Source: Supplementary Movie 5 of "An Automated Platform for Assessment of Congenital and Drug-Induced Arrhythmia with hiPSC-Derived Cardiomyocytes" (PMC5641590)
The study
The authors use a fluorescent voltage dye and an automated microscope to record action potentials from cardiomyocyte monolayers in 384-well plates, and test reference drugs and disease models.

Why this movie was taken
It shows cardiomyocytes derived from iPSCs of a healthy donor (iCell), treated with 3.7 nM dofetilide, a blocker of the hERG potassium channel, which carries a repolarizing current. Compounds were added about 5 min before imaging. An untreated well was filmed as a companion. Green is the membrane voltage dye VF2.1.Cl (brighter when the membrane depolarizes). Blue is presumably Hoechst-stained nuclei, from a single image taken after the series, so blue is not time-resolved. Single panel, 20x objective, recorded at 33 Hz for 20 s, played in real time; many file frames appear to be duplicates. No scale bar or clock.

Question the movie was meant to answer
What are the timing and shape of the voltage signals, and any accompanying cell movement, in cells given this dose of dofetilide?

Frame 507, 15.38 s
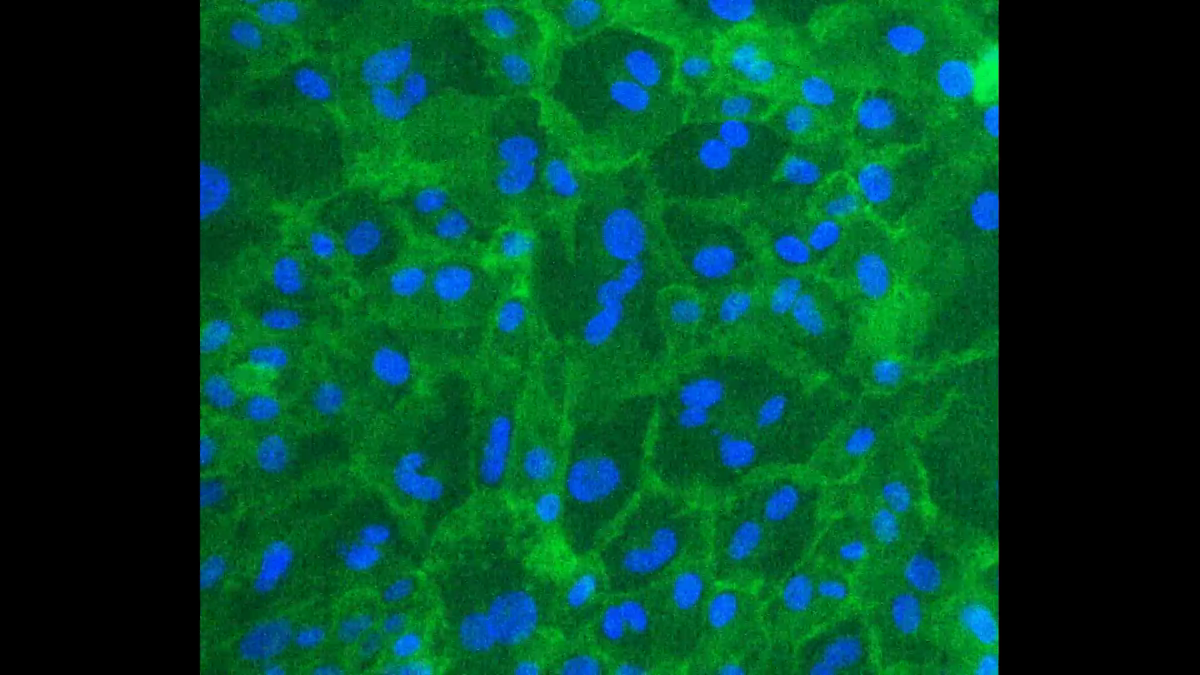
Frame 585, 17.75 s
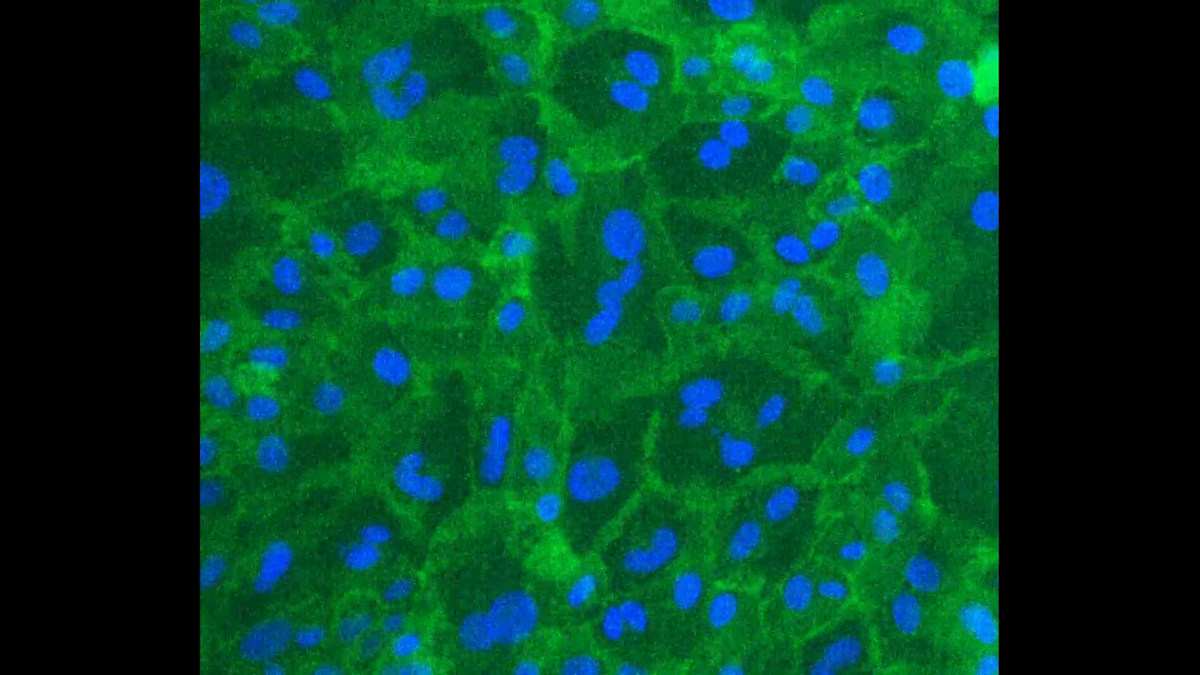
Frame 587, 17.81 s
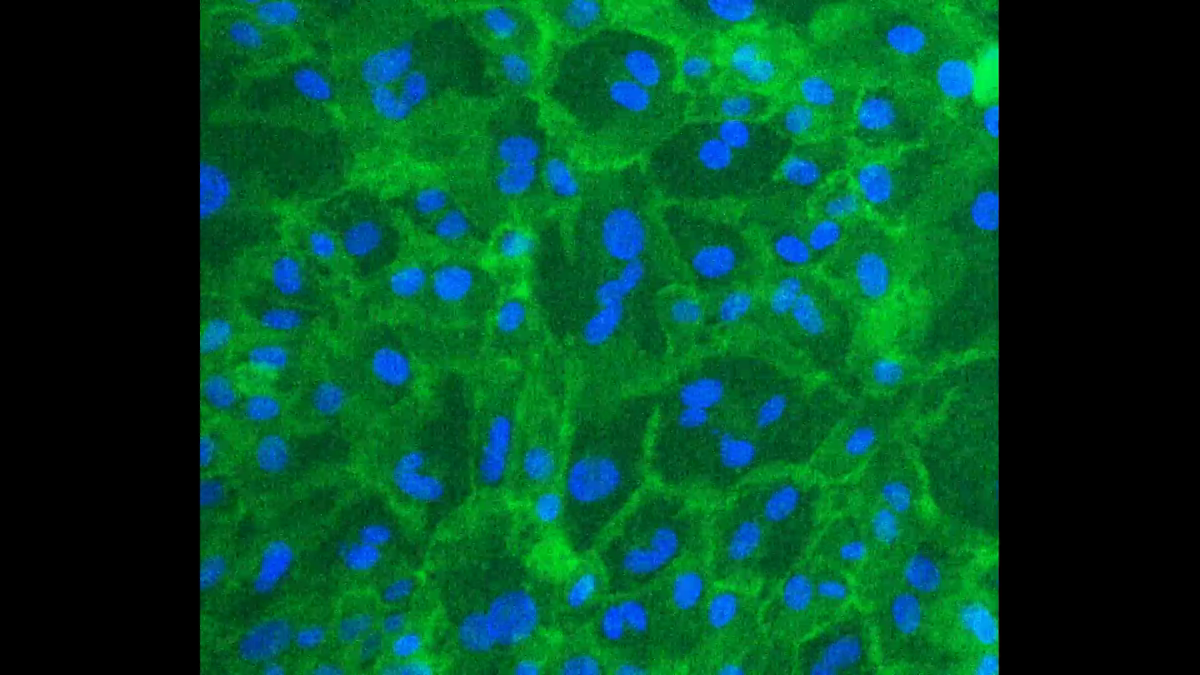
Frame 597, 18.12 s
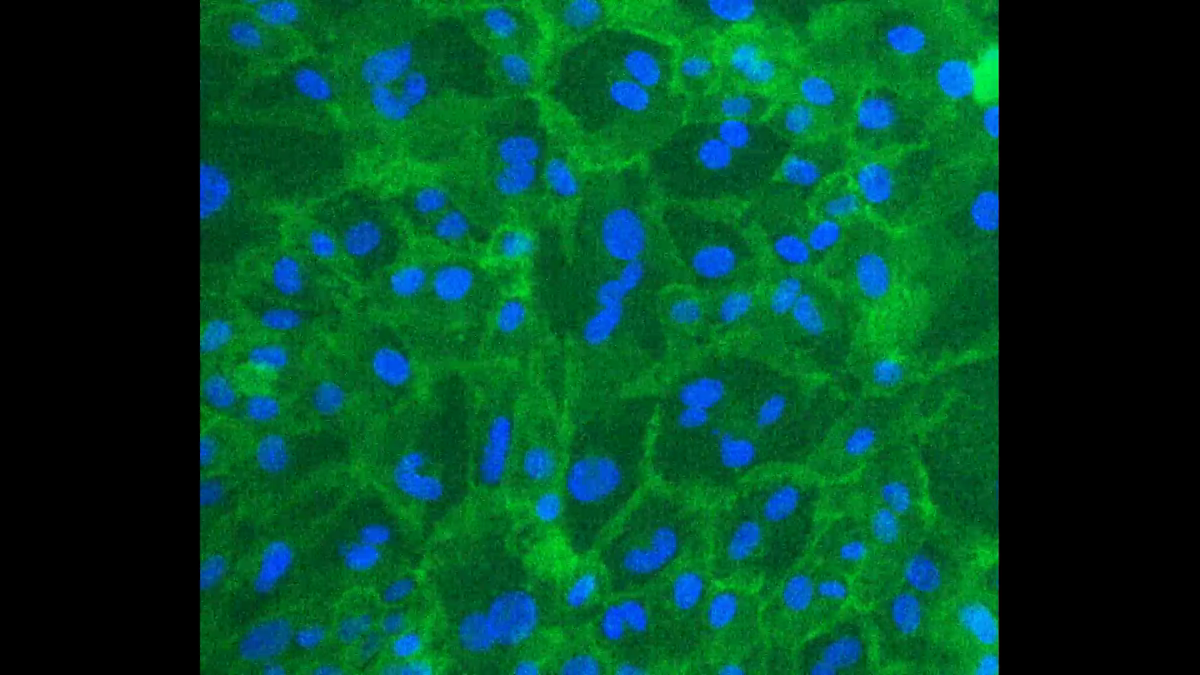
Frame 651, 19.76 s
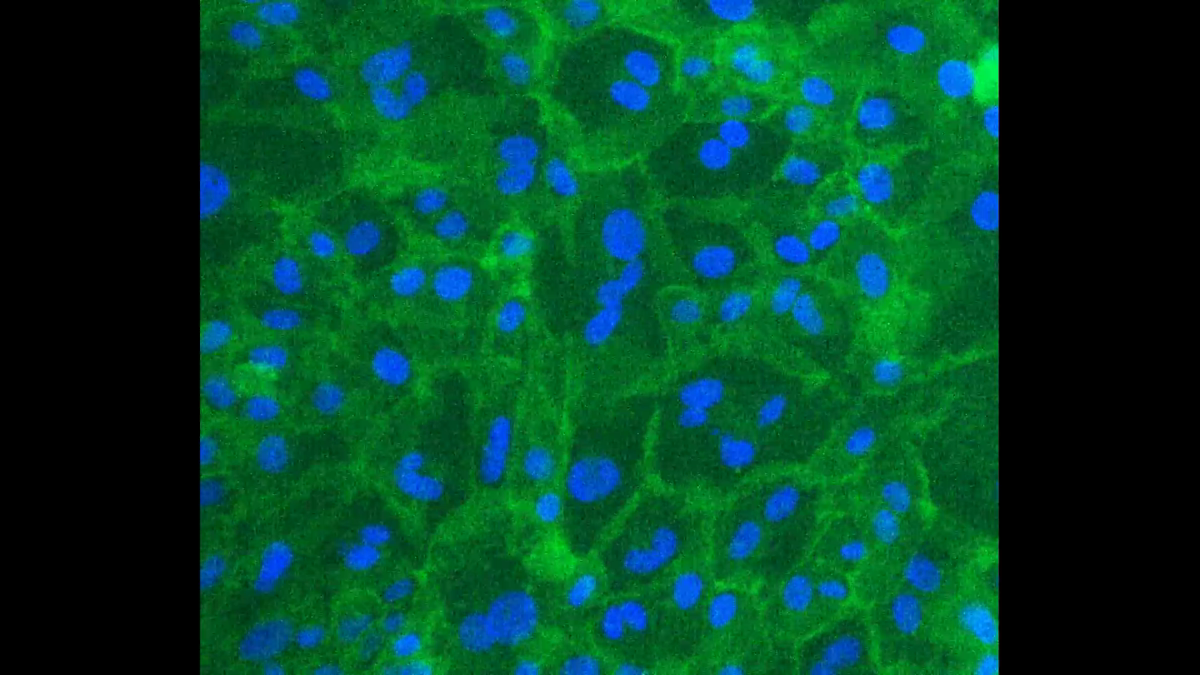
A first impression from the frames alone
A nearly full action potential starts almost at once after repolarization, without the usual diastolic climb, and enters from one side. Seen: the signal falls to about 8% of the upstroke's height by 17.69 s, then climbs to 97% by 17.81 s, while the two earlier full upstrokes followed about 0.8 s of rest and slow climb. At 17.75 s one side is brighter than the opposite side, which is the only hint of a travelling front in the movie. Inference: neighbouring tissue outside the field may have still been depolarized or in an afterdepolarization and re-excited this region through gap junctions, so dispersion of repolarization across the well could create triggered activity. A local late-repolarization trigger is the alternative.

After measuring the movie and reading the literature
Drugged heart cells fire again before resting
In one well given a potassium-channel blocker, a sheet of human heart cells fired a near-full beat straight from the end of the previous one and the upper left of the view led; the authors already plot this beat, and untreated cells can show a similar, somewhat shallower, side-to-side delay.

What cannot be tested comes first. The beat's origin lies at the edge of or outside the view, the dye gives no absolute voltage, and the 61 ms sampling gives no conduction speed. The cause is therefore inference.

What is seen is one event in one well. In cells given 3.7 nM dofetilide, the voltage signal falls from a small afterdepolarization at 17.08 s, is still declining at 17.69 s, and is almost at full height by 17.81 s. It takes off at about 10% of the upstroke, as low as the full beats at 5 and 12 s, but without their rest and slow climb. It is not unique: 5 of 7 upstrokes in this movie leave a falling signal, against 0 of 12 in the untreated well, 11 of 20 at 11 nM and 30 of 31 at 100 nM. It is the lowest-starting and largest of those five.

The side-to-side difference is real. In frame 585 the upper left had completed about 30% of its rise and the lower right almost none; a plane explains 68% of block variation. The direction varies between upstrokes, which argues against a readout artefact.

One-sided entry does not by itself point to a drug effect: untreated cells in Movie 1 lead from one side on 3 of 3 beats. However, when Movie 1 is averaged to a similar exposure and upstroke fraction, its slopes are about 0.04-0.07 against 0.11 here, and the matched untreated Movie 4 shows no comparable gradient. Slower conduction or a nearer origin therefore remains open.

Nor can re-excitation by a late-repolarizing neighbour be dismissed. Repolarization times before the beat show no clear order, but an injection test shows that lateness of 20 ms across the field would barely be seen and only about 40 ms would be recovered. A slight excess on the left at 577-579 had gone by 583.

The authors plot what looks like this same recording: Fig. 3A, fifth trace, shows the final pointed dip and tall spike. They report EADs and prolongation, and Supplementary Fig. 3c shows similar irregular traces with another hERG blocker. Supplementary Fig. 1 shows that strong light or dye can itself produce late second peaks, so a light contribution is possible, although Movie 4 shows none. Deep-take-off triggered beats are an established category, and launch from repolarization borders has been mapped in rabbit hearts.

I conclude that this is a real beat of a known kind, already in the source figure. All that is left over is which corner led in one frame. Whole-well, fast imaging would be needed to say where it began.

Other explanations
(a) Re-excitation by a still-depolarized neighbour (first reader), about 20%. For: one-sided entry, steeper than Movie 1; at 577 and 579 the left is higher by 0.03 and 0.02 per half-field, about 1.5-2 quiet SD (577 coincides with a probable key frame). Against: that difference is gone at 581-583; 50% repolarization before the beat has no clear order (7.6 +/- 4.7 ms x, 2.6 +/- 4.5 ms y; positive means the leading side repolarized earlier). Power: injected upper-left lateness of 10 ms was missed, 20 ms was marginal, 40 ms recovered (R2 0.20). So only lateness of about 40 ms or more inside the field is argued against; outside is unseen.
(b) Early pacemaker beat arriving from elsewhere, about 10%. For: take-off level equals the full beats'; a conducted beat need not show a local climb. Against: it interrupts repolarization within an arrhythmic run.
(c) Light damage adding to the drug effect: Supplementary Fig. 1e,i shows late second peaks in cells at high light or dye, and this beat comes in the last cycle. Against: Movie 4, same format, shows 0 of 12 such beats. Contribution not excluded.
(d) Readout, blending or coding, under 5%.

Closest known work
PMC5641590 (source, opened): nearest; same recording plotted in Fig. 3A. Left over: only that one corner leads at 17.75 s.
PMC8191176 (opened, passages): phase-3 EADs and triggered activity of near-full amplitude from low take-off; says they are rare in isolated ventricular myocytes, and that a cell or repolarization-gradient cause in tissue is unsettled. Differs: models, true voltages.
PMC10064840 (opened, passages): rabbit hearts with IKr block and low K/Mg; all 31 epicardial R-on-T beats arose at borders of long-APD islands. Same: the mechanism the first reader proposes. Differs: whole heart, mapped origin; here no border is visible and none smaller than about 40 ms could be detected.
PMC10487143 (not opened, search listing only): review of optical mapping of iPSC monolayers.

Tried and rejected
Fixed readout delay or blending (direction varies); key-frame coding; recovery of even frames (viewer returns the odd neighbour); reading the flat maps at 10.09 and 12.22 s as synchronous take-off (those frames caught only 7-8% of the rise). Withdrawn from my first draft: that conduction is shown to be normal, and that absence of a repolarization gradient is strong evidence (injection test). The maps in a check included black side bars and were redone on the lit field.

